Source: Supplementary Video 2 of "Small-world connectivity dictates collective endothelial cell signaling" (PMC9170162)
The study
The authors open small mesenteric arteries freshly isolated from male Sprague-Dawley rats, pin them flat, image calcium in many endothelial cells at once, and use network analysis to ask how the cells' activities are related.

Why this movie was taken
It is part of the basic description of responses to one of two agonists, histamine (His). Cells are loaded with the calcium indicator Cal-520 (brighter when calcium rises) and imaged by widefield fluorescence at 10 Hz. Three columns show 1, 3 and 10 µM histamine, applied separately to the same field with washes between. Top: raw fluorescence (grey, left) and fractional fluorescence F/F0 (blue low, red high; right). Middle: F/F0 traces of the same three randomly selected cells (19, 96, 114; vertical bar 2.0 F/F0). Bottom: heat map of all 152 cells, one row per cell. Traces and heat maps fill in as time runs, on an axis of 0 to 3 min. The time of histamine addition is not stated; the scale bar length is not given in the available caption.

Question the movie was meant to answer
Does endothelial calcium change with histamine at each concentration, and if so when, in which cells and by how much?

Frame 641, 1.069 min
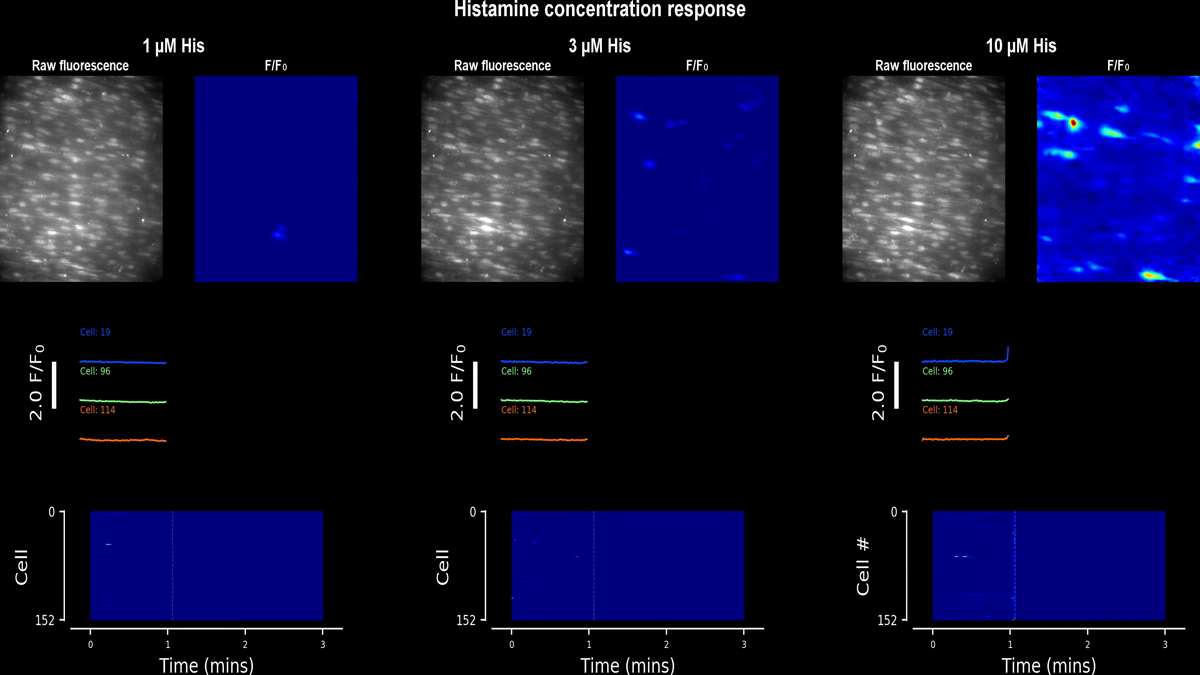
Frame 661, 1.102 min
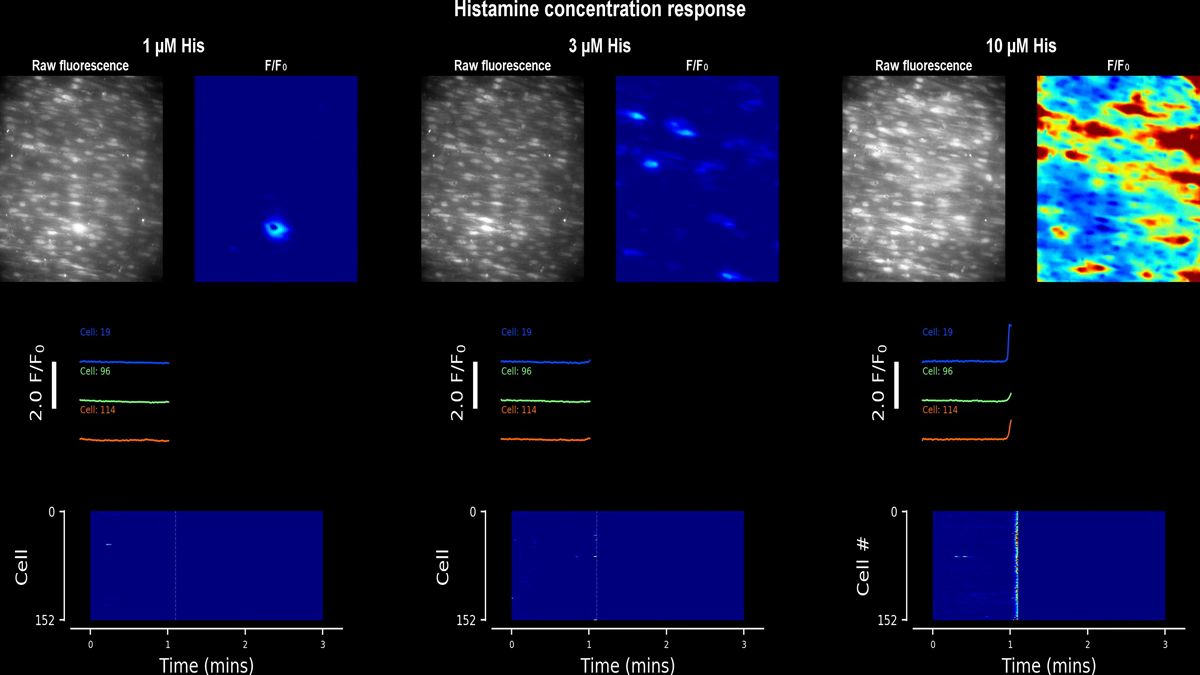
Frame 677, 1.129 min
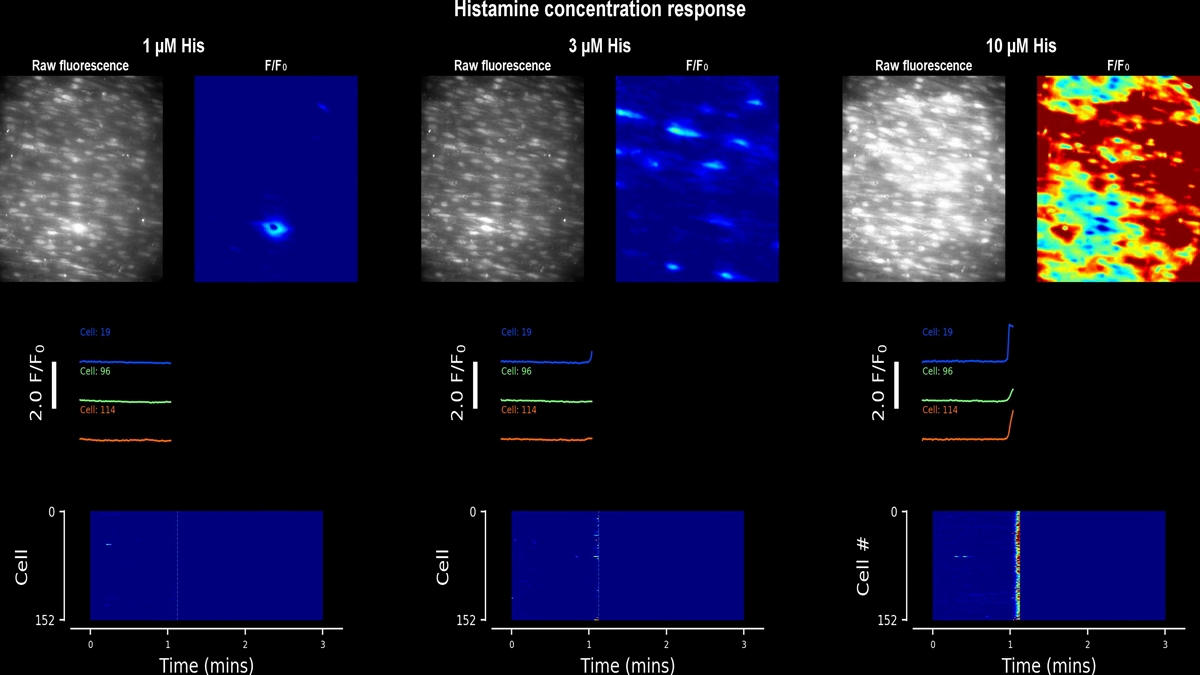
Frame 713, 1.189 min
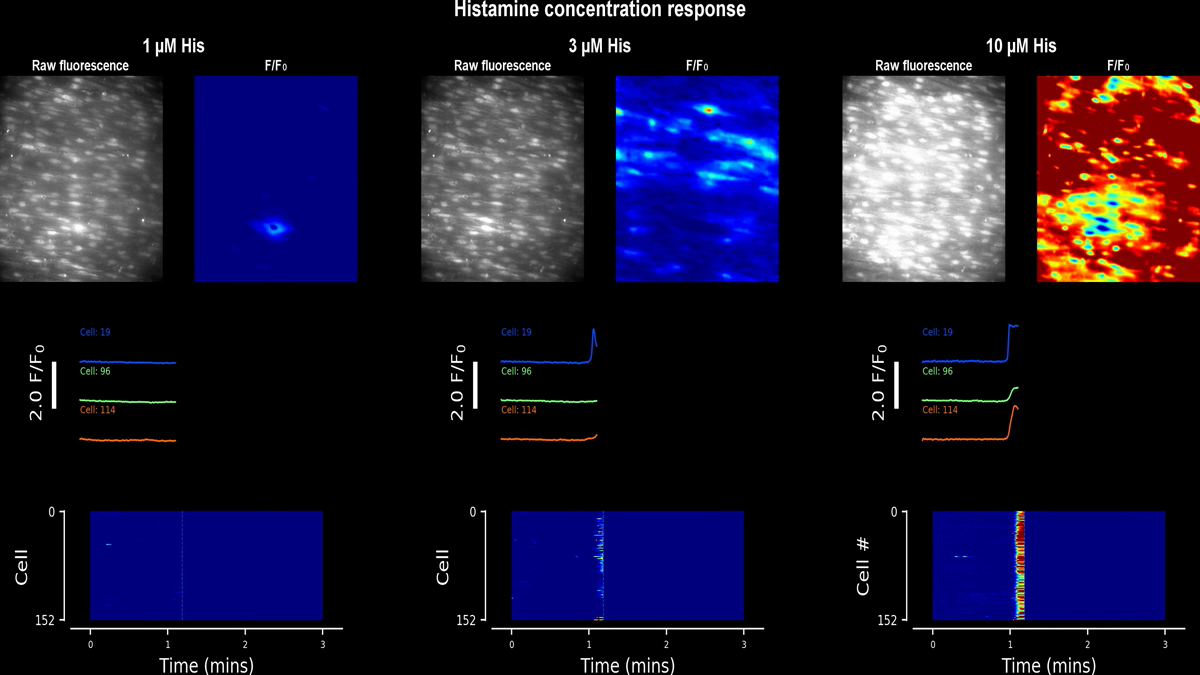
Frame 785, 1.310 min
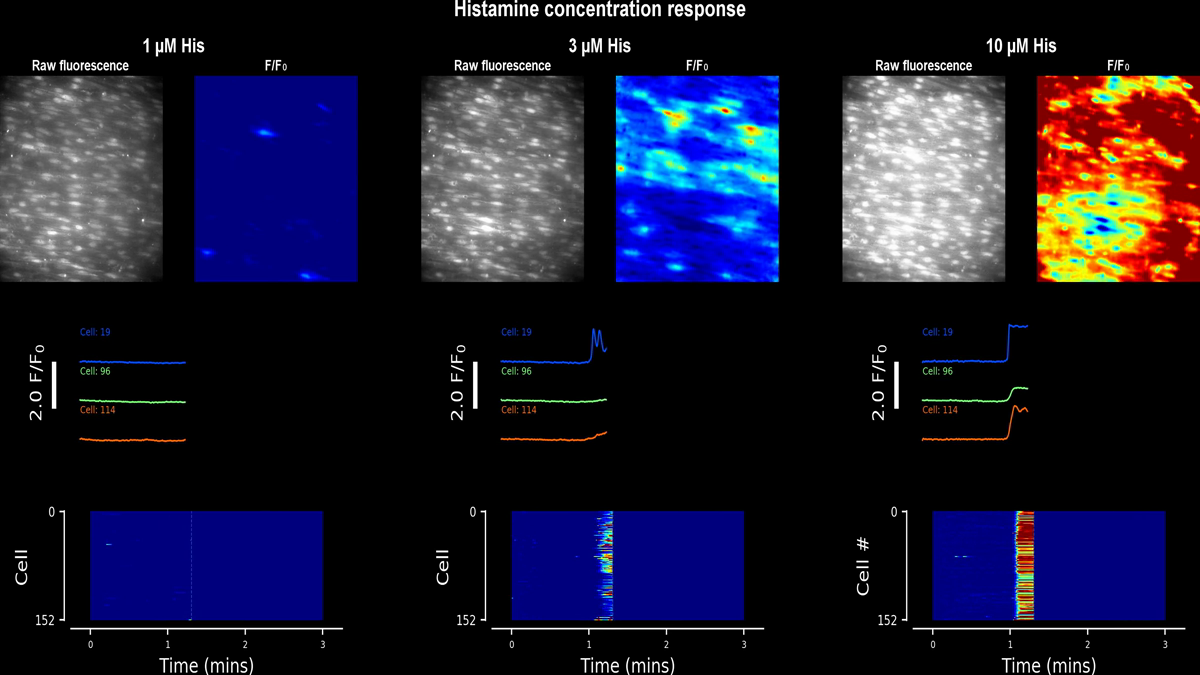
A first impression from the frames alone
First on, last off: the same few sites seem to fire at 1 µM, lead at 10 µM and stay high longest. Seen: two groups strongly raised at 1.102 min in the 10 µM run lie at about the same places as the last strong spots at 2.2–3.0 min. Brief 1 µM events near 1.31, 1.46, 1.54 and 2.23 min lie near these two groups. Another site, a leading responder at 1.069 min with 10 µM, closely matches 1 µM events near 1.88 and 2.57 min. An island in the weak half also rises early at 10 µM and stays high until about 2.6 min. Inference: one fixed sensitivity ranking could set threshold, latency and persistence together, rather than separate machinery for onset and for termination. Notes treated these features separately.

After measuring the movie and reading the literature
Most histamine-sensitive artery cells tend to respond first and strongest
In one artery field, lining cells that flickered at the lowest histamine dose tended to rise earlier and sit higher at the end of the top dose (10 of 36 top-ranked cells were top in all three), but there was no clear sign that they switch off more slowly.

The first reader proposed that endothelial sites firing at 1 µM histamine also lead at 10 µM and stay high longest, so that one sensitivity ranking could set all three. The tests that would settle the last part, agonist washout and randomised doses, cannot be run on this movie, and the nearest one that can, half-decay in 51 unclipped cells, shows no relation to onset (r 0.00).

The named sites are mostly real. The three runs register within a pixel. One cell at each of the two groups and one near the leading site on the left are in the top fifth for 1 µM peak, earliness at 10 µM and late level. The island in the weak half has 1 µM activity and a high late level, but only average onset.

Across 141 cells it is a tendency. Of 36 cells with the largest 1 µM peaks, 20 are among the earliest quarter at 10 µM, 19 among the highest late, and 10 are both, against 2.2 expected for all three. After regressing out brightness and position, 1 µM peak still goes with earlier onset (-0.36) and higher late level (+0.43); activity before histamine predicts nothing. But 11 of 34 early cells had no 1 µM event, and in the 51 unclipped cells the onset link is only -0.18.

The simplest account is gain: a more responsive cell crosses a threshold sooner, fires at a lower dose and sits higher. The 3 µM response predicts late level at +0.80, and with it held fixed 1 µM firing adds little (+0.11). Persistence as such is unresolved: decline after 1.7 min is slower in 1 µM-active cells (-0.38, n=118), yet half-decay does not follow latency. What sets gain is untested.

In the acetylcholine movie, early cells also stay higher (-0.33), but the low-dose link is weak (-0.21) and lost after surround subtraction (-0.11, p 0.19).

Most of this is ordinary. SI Fig. 5 shows what appears to be this field, with colours kept across doses and an example cell that spikes at 1 µM, rises first and stays highest at 10 µM. The same group described fixed sensitivities, clusters and repeatable initiating cells. In HeLa cells at the same doses, decay was judged not to follow sensitivity. What is left as new is the set of per-cell numbers from one histamine field with clipped data.

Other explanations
1. Resting brightness or haze. Real in part (F0 vs late level -0.41, vs latency +0.43), but histamine links survive F0 regression and surround subtraction (1 µM peak vs latency -0.38, vs late level +0.53). Sole cause about 7%.

2. Regional gradient or wash-in. Half-field median latency differs by 0.2 s; 1 µM peak vs latency holds in each half (-0.48 weak, -0.49 strong) and after cubic position (-0.36). Sole cause about 5%; contributor likely.

3. Threshold latency merely restates amplitude. Largely accepted. Amplitude-normalised half-rise in unsaturated cells vs 1 µM peak is -0.39 without and +0.10 with surround subtraction, so independent timing is not established.

4. Clipping creates apparent persistence. Unresolved. For no: in 118 cells unclipped after 1.7 min, decline rate tracks 1 µM peak (-0.38) and latency (+0.24). For yes: half-decay in 51 never-clipped cells does not track latency.

5. Spread from leader cells. Neighbour swaps keep about 40% of the onset correlation (-0.20 of -0.51), so clustering or spread contributes.

6. Ascending-dose sensitisation. Methods give 5 min washes and a non-cumulative series. Order is not controlled in this movie; not excluded.

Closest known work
PMC9170162 (source, opened): same data; shows amplitude order kept across doses and one example cell with the whole pattern; no per-cell ranking of latency or decay found.

PMC4836367 (opened, passages), the nearest other paper: rat carotid endothelium, ACh. Same: fixed cell sensitivities, clusters of like sensitivity, low-dose cells as an initiating ensemble, repeatable wave pattern. Differs: ACh, pressurised artery; no test in the passages read of whether sensitive cells stay high longest.

PMC3903530 (opened, passages): same HeLa cells at 1, 3 and 10 µM histamine. Patterns reproducible; cites reproducible amplitude, frequency and latency 'fingerprints'. Concludes histamine sensitivity does not explain the decay time constant and links it to PLC-beta isozymes. Weighs against one ranking for onset and termination; differs in cell type and in measuring oscillation damping.

PMC12621180 (opened, passages): agonist clusters in venous endothelium; no onset-to-decay ranking in the passages read.

PMC5199124 (abstract only): pre-existing cell states set calcium responses to ATP.

Left as new: only the per-cell numbers linking 1 µM firing, 10 µM onset and late level in one intact-artery field.

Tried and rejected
Half-decay in 51 never-saturated cells: no relation to latency. Half-rise time: sign not stable under surround subtraction. Peak-normalised persistence over all cells: not trusted, because the peak is clipped in 97 of 170 ROIs. Display colour inversion for amplitude: clipped at both ends, used only for maps. The ring event at 1.07-1.2 min in the 1 µM run (x~78, y~150) was excluded: dark centre over the brightest patch, probably movement or clipping (inference). Heat map: fewer pixel rows than its 152 cells, so not used. Retained fraction against immediate neighbours: near zero with latency (-0.07). Not testable here: washout, dose order, other arteries.

